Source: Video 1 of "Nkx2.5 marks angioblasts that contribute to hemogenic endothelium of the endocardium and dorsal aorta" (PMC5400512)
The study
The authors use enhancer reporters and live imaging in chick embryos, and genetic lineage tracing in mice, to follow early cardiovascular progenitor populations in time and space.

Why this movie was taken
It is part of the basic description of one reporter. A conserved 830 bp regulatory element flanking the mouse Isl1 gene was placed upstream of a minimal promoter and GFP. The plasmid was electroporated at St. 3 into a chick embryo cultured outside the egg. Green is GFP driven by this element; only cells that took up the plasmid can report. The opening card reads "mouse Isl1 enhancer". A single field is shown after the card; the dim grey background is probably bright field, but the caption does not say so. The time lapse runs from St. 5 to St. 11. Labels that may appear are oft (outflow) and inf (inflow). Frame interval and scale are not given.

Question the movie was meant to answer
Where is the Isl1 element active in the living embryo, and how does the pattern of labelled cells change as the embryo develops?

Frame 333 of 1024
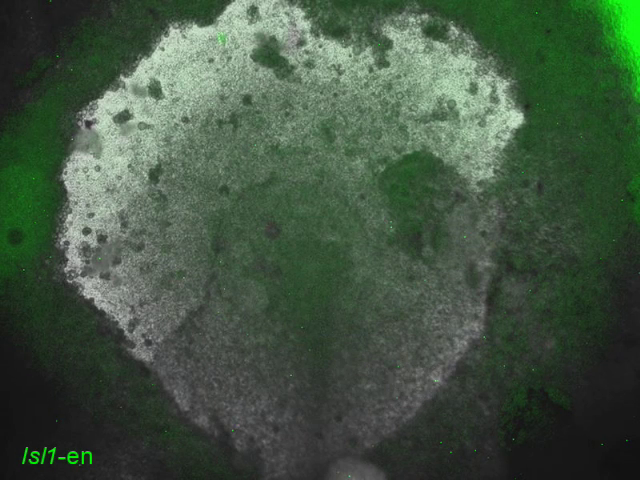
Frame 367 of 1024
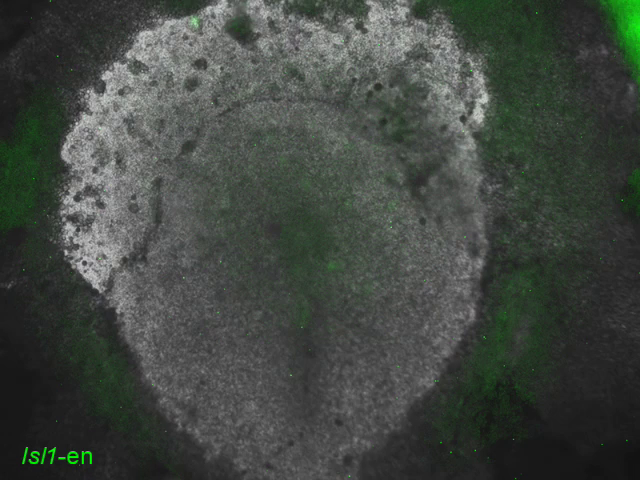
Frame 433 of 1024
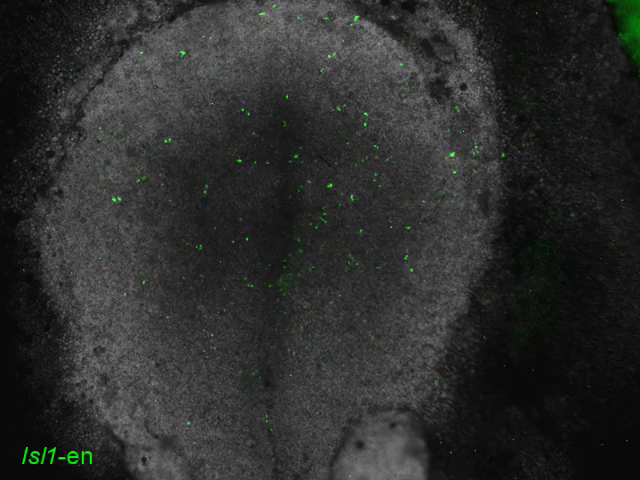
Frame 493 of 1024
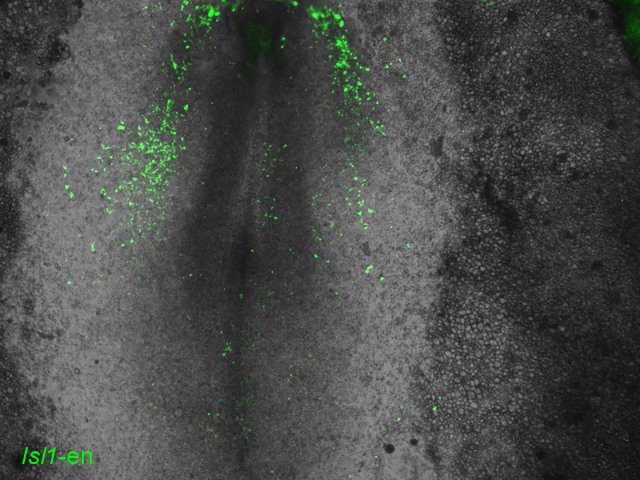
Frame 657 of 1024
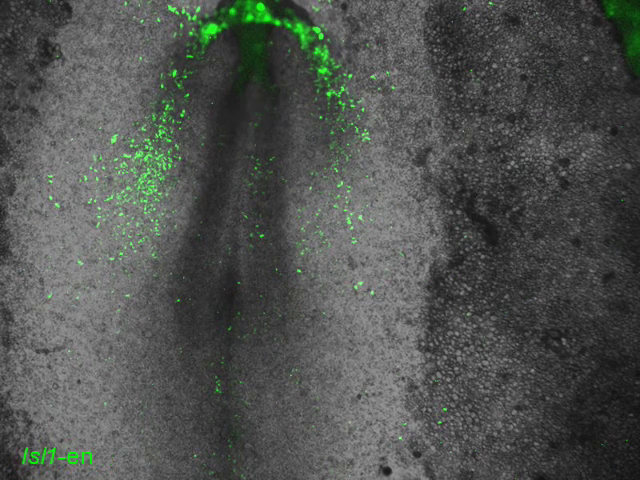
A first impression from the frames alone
Many neighbouring cells light up almost together in one lateral patch. Seen: at 458 this territory holds only a few sharp cells. By 486 it contains many small, faint cells, and by 493 many bright ones, while other cells are in focus at all three times. Crowding is too slight to account for the gain. Inference: a regional cue (for example a BMP-related signal or a newly available transcription factor) may switch the element on across a neighbourhood, rather than cells starting at random. The front of the bands leads, so activation may spread from front to back. GFP lags transcription, so the true onset would be earlier. A focus shift that brings one layer into view is the main alternative.

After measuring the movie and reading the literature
One side of heart field fills with reporter
In one chick embryo, a patch on one side of the forming heart field went from 63 to 175 detectable cells in five time points, which fits gradual build-up of an Isl1 reporter in its known territory, though the film cannot show whether the cells were switched on together or by what.

What cannot be settled comes first. Whether cells in the patch switched on together was not tested cell by cell, because they become too dense to link at this spacing. At the level of tissue strips, two measures disagree. By twice baseline, six left strips start over three steps, 459 to 477, and a seventh at 489. By a quarter of final signal, all six of six start within one step, 471 to 477, which favours the first reader. The cause is also untested: nothing here perturbs BMP, Wnt or any factor.

The gain itself is seen, in one of one embryo. New images arrive every six file frames. In a box moved with the tissue, spots stay at 29-40 until frame 453, then rise from 63 at 459 to 175 at 489, with 4.7-fold more green signal over those five steps. The whole left side goes from 104 to 222 spots, the right from 113 to 137, the midline from 106 to 102. Midline brightness, midline spot size and normalised sharpness stay about flat, and the Methods describe merged Z-stacks, so general refocusing is unlikely. Two points count against a purely local reading: frame 459 has a small global rise, and left spots grow in apparent size as crowding or slight blur would produce. Compaction is at most 1.6-fold, so crowding contributes without explaining the gain.

A front-to-back sweep is only partly supported. The right front strips follow that order, as do left core to rear, but left front strips lag the core and the right rear strips run early.

The ordinary explanation is reporter onset and accumulation in the known Isl1 field. The paper shows this element matching Isl1 RNA and protein at St. 8 and shows stills at St. 5 and St. 8. I first thought the St. 5 still revealed these cells before the movie did; compared again, it fits frame 465 best, when the movie shows them too, so that argument is dropped. A display floor may still hide dim cells, but this is inference. A review places chick Isl1 across the cardiogenic area from HH4, and Isl1 protein fills the splanchnic mesoderm by HH8. The nearest live result, in mouse, sees dense Isl1-lineage label appear in splanchnic mesoderm over a short time.

The left excess most likely reflects mosaic plasmid delivery; this is not quantified. Video 2 is lit on both sides from its first frame, so it repeats the territory but cannot test onset. What remains new is only the timing in a single embryo.

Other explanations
1. Discrete neighbourhood switch (BMP, Wnt, new transcription factor): 15%. For: 6 of 6 left strips reach 25% of final signal within one step. Against: twice-baseline times spread over three steps in those six strips, five in all seven; no perturbation exists to test it.
2. Front-to-back wave (not exclusive): 20% as a component. For: right strips y=60 to 165 cross at 447, 453, 471, 489; left core to rear 459, 471, 477, 489. Against: left front strips (477) lag the core (459); right rows at 200, 235 and 270 (477, 465, 441) precede the row at 165 (489).
3. Focus shift: 5%. Against: merged Z-stacks (Methods), flat midline spot size and sharpness. A local tilt was not tested and cannot be without the stacks.
4. Migration or crowding alone: 5%. Against: whole-side counts double. It contributes to density.
5. Division alone: unlikely; 2.8-fold more spots in five steps; real time per step unknown.
6. Left-right difference as biology: unlikely, untested; mosaic delivery is enough, and Video 2 is lit on both sides.

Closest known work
PMC5400512 (opened): same element and stages; shows the St. 5 and St. 8 pattern; does not measure onset.
PMC3552366 (opened): review; chick Isl1 initially (HH4) overlaps the entire cardiogenic area, citing Yuan and Schoenwolf 2000 (not opened). Same territory; no live timing.
PMC3521730 (opened): chick Isl1 protein throughout splanchnic mesoderm at HH8; fixed sections.
PMC5731822 (opened): nearest live result; in mouse, dense Isl1-Cre lineage label appears in splanchnic mesoderm from about 2 h 24 min to 4 h of the movie while the crescent has few. Differs in species and in reporting lineage rather than enhancer activity.
Left as new: only the spot counts and strip timing in this one embryo.

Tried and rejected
Withdrawn after re-checking: my earlier reading that the figure still shows the patch cells at the time of 458; the still fits 465 better. Also withdrawn: that staggered onset refutes 'together'; a second measure puts 6 of 6 strips within one step. Rejected: global gain or refocus across 459-489; pure crowding; dependence on GFP versus bright-field tracking. Not run: single-cell onset (spots too dense to link), patch-level control RFP (image only), local tilt (no Z-stacks). Front-to-back wave was not monotone on either side. Video 2 cannot test onset and its red channel also carries the extraembryonic signal. A display or acquisition change around 423-429 (spots 56 to 204) lies before the window.

